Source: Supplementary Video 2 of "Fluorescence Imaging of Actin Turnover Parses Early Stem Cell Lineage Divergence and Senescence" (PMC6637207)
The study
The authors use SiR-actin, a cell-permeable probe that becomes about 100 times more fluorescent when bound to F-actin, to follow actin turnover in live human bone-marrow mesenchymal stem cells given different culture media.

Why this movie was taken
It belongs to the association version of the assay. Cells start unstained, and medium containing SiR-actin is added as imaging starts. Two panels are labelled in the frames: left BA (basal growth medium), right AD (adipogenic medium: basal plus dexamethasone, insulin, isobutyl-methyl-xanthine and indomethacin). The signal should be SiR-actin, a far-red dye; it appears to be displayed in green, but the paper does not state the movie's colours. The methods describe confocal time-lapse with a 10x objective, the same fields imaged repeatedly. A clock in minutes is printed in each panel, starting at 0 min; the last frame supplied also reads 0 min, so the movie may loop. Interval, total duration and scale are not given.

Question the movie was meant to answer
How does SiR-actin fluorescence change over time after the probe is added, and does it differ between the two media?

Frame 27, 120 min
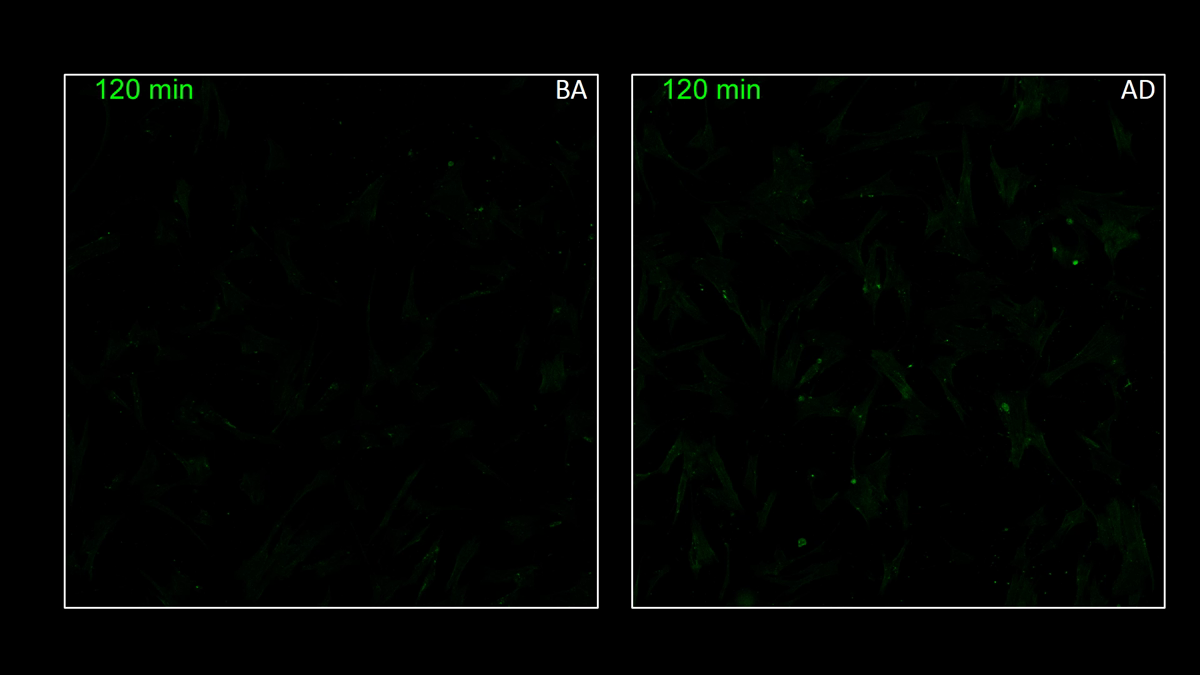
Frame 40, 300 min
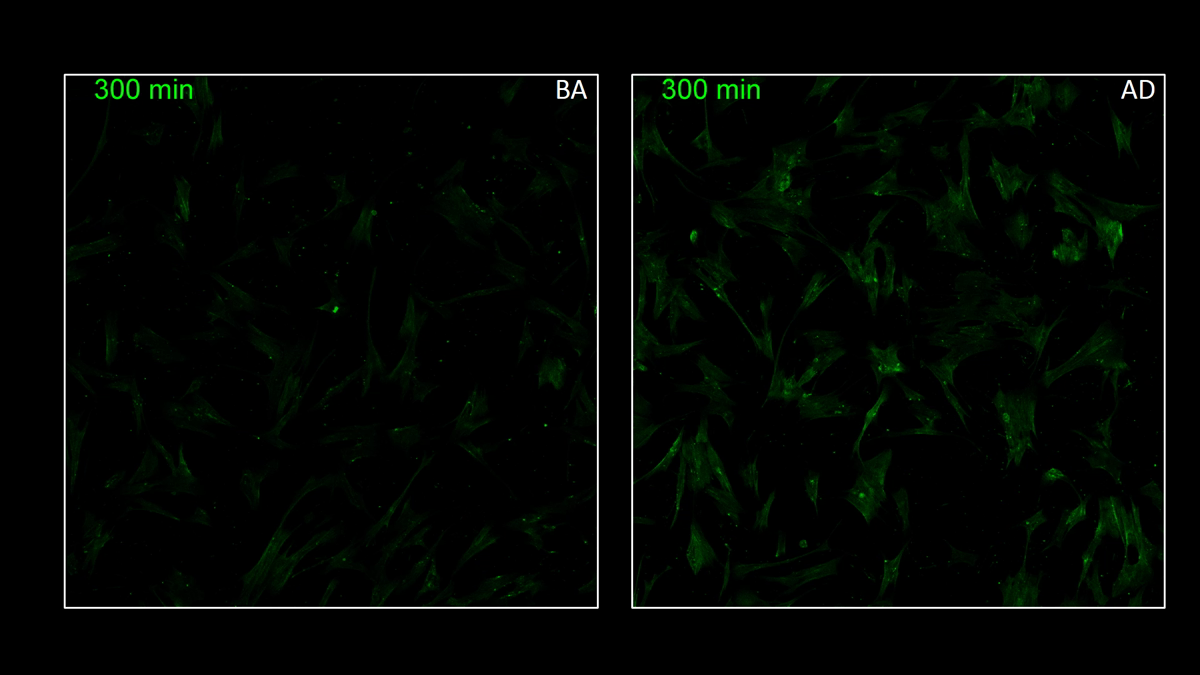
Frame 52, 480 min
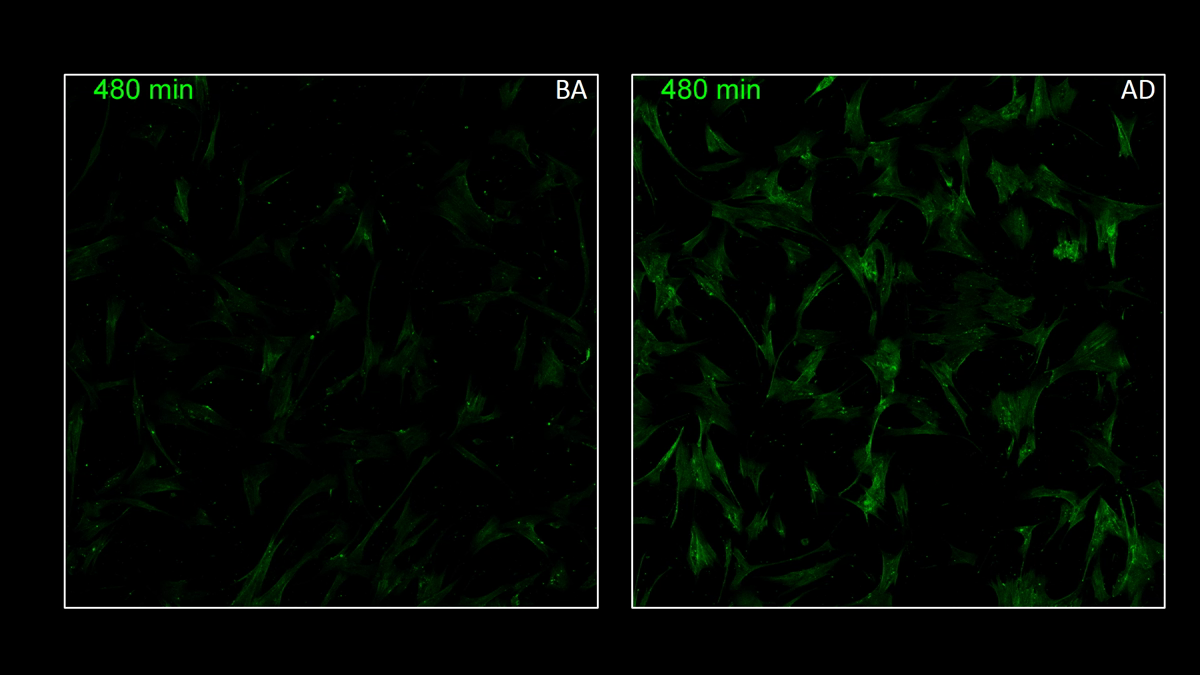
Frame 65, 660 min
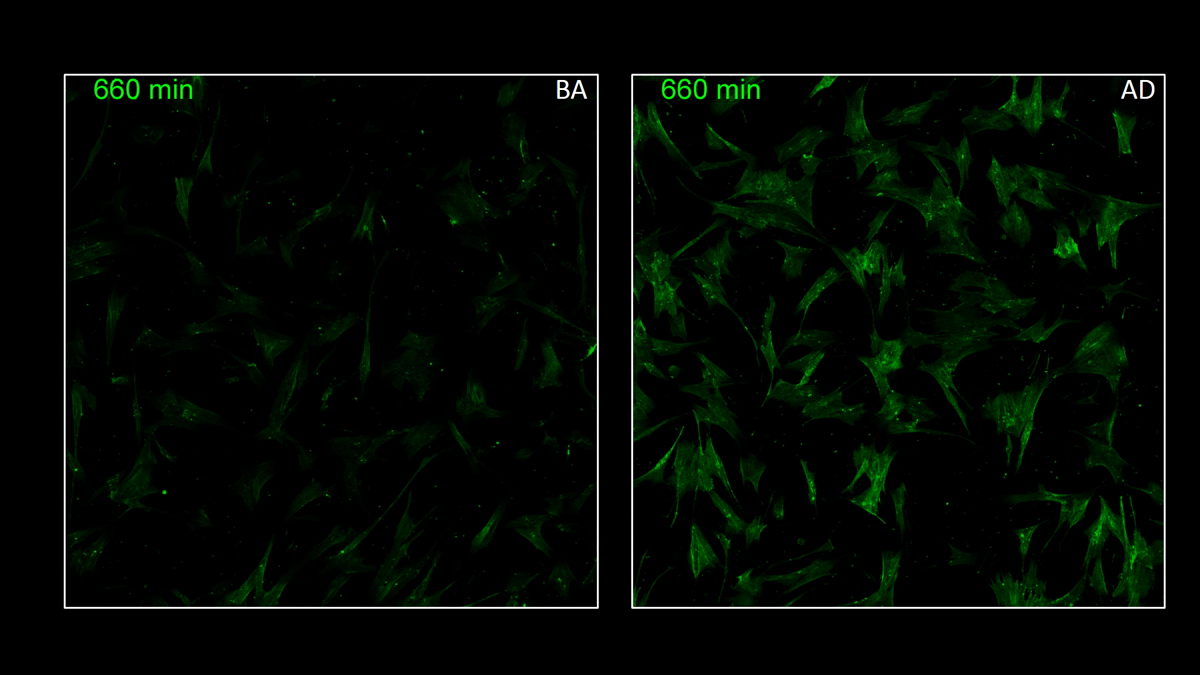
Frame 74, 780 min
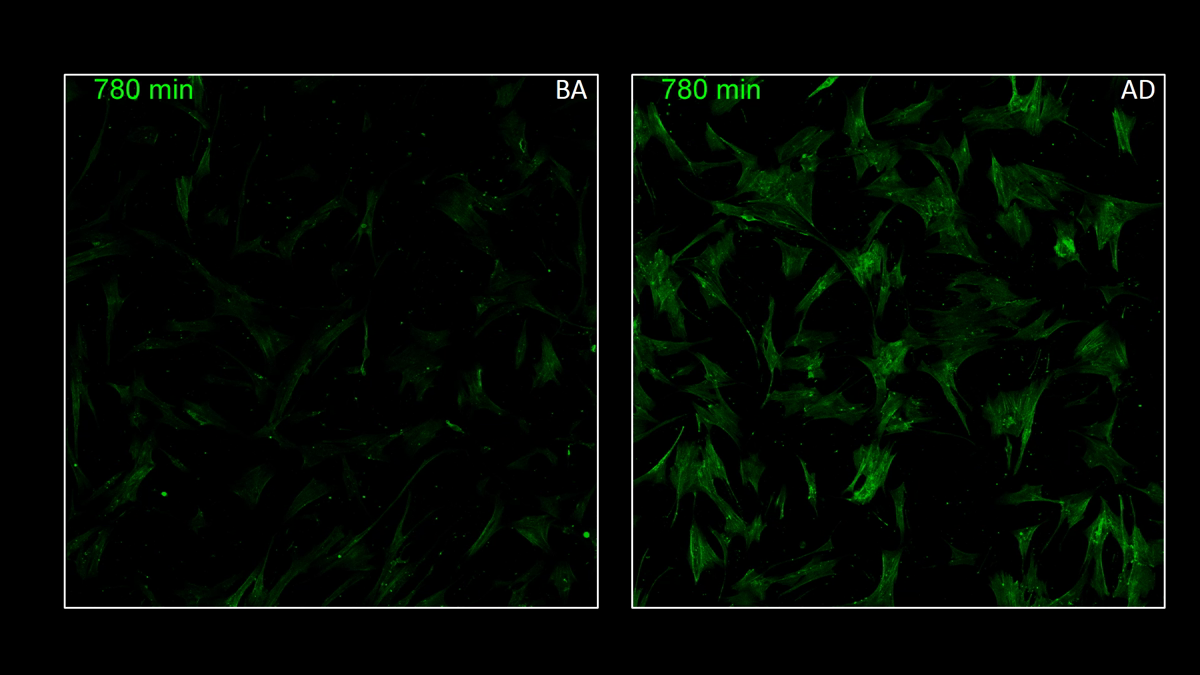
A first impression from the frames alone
The dimmer basal population levels off first, while the brighter adipogenic one keeps gaining SiR-actin. Seen: basal cells are nearly flat by 660 to 780 min at about 2/7 of the adipogenic field signal, while adipogenic cells are still rising at 780 min. Established: in simple uptake and loss, faster binding or exchange alone brings cells to their endpoint sooner; a higher and later endpoint needs slower loss or more sites. Inference: probe retention or F-actin amount differs between media, and the cocktail may itself restrict probe export (indomethacin is a known MRP inhibitor). A steeper curve is therefore not by itself a turnover measurement.

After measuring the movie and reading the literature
Adipogenic medium makes cells hold actin dye longer
Stem cells in ordinary medium nearly stop gaining an actin dye after about eleven hours while cells in fat-inducing medium keep gaining it; a companion wash-out movie shows slower dye loss in fat-inducing medium, and whether slower actin turnover or blocked dye export causes this has not been tested.

What cannot be decided comes first: nothing here tests why adipogenic cells keep the probe. There is no indomethacin-only arm, no efflux block in adipogenic medium, and no probe-independent turnover measurement.

What is seen is firm within its scope of one field per medium. When SiR-actin is added, the basal field gains 2% in its last two hours and ends at 0.28 of the adipogenic field, which still gains about 9%. The basal plateau is an average: 12 of 25 basal tiles fall and 12 of 25 still gain 5% or more, while 1 of 25 adipogenic tiles falls. The earlier time course is uniform: 24 of 25 basal tiles had filled a larger fraction by 300 minutes than the adipogenic median. Dimming the adipogenic panel and adding a black floor does not flatten it.

The paper's other movie gives an independent test. If uptake and loss follow one simple step, loss after washing should set how soon uptake levels off. Loss is 0.0035 per minute in basal and 0.0013 in adipogenic medium; uptake approaches its endpoint at 0.0041 and 0.0015. All 24 usable adipogenic tiles lose probe more slowly than the slowest of 22 basal tiles. Faster binding alone or more sites alone is therefore contradicted in this model. Two results count against reading it too neatly. Adipogenic wash-out fits better with a residual, which gives 0.0018 per minute and a ratio of 1.9. And chondrogenic cells, in the paper's plots, lose probe more slowly than basal yet level off sooner.

None of this is new as an observation. Figure 3b plots these curves, Figure 3a the slower loss, and Figure 6 a lower dissociation constant. The authors conclude slower actin turnover.

The first reader's caution is reasonable but remains inference. The authors report that verapamil, an efflux blocker, prolonged retention and spoiled the decay curves. Adipogenic medium holds 200 micromolar indomethacin, twenty times a dose that blocked MRP export of another dye. SiR-actin stays in washed fixed cells and needs verapamil to stain U-2 OS cells. Against this, indomethacin spared P-glycoprotein, verapamil hardly changed rhodamine 123 export from marrow stem cells, the pump carrying SiR-actin here is unknown, and cytochalasin alone slows decay.

Verdict: confirmed, already plotted, with slower loss supported and its cause untested. The remaining value is a confound with a cheap control, indomethacin alone in basal medium.

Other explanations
1. Slower actin turnover (authors' reading). For: low-dose cytochalasin slows decay modestly (Fig 2b); media swap reverses AD. Against: no FRAP, no export control for AD. About 0.5 as a substantial contributor.
2. More F-actin or binding sites alone. Predicts a higher endpoint at equal rates; rates differ about 2.8-fold in uptake and 1.9 to 2.7-fold in wash-out. Under 0.05 as sole cause in a one-step model. Rebinding to more sites could slow net loss and is not excluded; the AD residual would fit it.
3. Faster binding or entry alone. Predicts an equal or earlier plateau in AD and equal wash-out; contradicted by both movies. Under 0.03 as sole cause.
4. Bleaching making the BA plateau. If exposures were equal (inferred), bleaching cannot exceed AD loss of 0.0013 to 0.0018/min and cannot supply all BA loss. Under 0.05 as main cause. The needed test, fewer exposures, is not available.
5. Display floor or dimness. AD dimmed and floored still rises. Under 0.03 for the plateau; may bias absolute ratios and early times.
6. SiR-actin stabilising actin more where loading is higher (seen in other cells; not tested here). About 0.15 as contributor.
7. Field density or spreading. Coverage differs, so this may supply part of the amplitude, not the rates.

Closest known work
Nearest: PMC6637207 (source, opened). Same curves and slower AD loss, assigned to turnover. Left as new: only the untested suggestion that the medium itself limits dye export.
PMC12684325 (opened): SiR-actin needs verapamil in U-2 OS, is retained after wash in fixed cells, labels live HeLa with a lag and half-time about 111 min, and perturbs actin. Not MSCs, no differentiation medium. It cites a 2020 paper on overcoming efflux of actin probes, not found or opened.
PMC2063393 (opened, passages): 10 uM indomethacin blocks MRP export of BCECF, not P-glycoprotein export of rhodamine 123. Different dye and cells.
PMC11765172 (opened, passages): marrow MSCs express P-glycoprotein; ABCB1 and ABCC1 fall after adipogenic differentiation over weeks; verapamil effect on rhodamine 123 small. No SiR-actin.
PMC8303455 (opened, passages): verapamil mentioned as able to improve SiR-actin uptake; chick embryos.
PMC7364498 (not opened, search abstract): review of actin in MSC fate.

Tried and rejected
Display floor and dimness (simulated; wash-out floor sensitivity). Saturation. Repeated frames: held stills. Fixed late masks, biased by moving cells. AD/BA ratios of 4 to 5 before 60 min, unreliable from debris and floor. Single-exponential AD wash-out: kept for comparison, but a residual term changes it to 0.0018/min. Searches for SiR-actin export affected by indomethacin or IBMX, or during adipogenic induction, found none. Supplement images could not be opened.

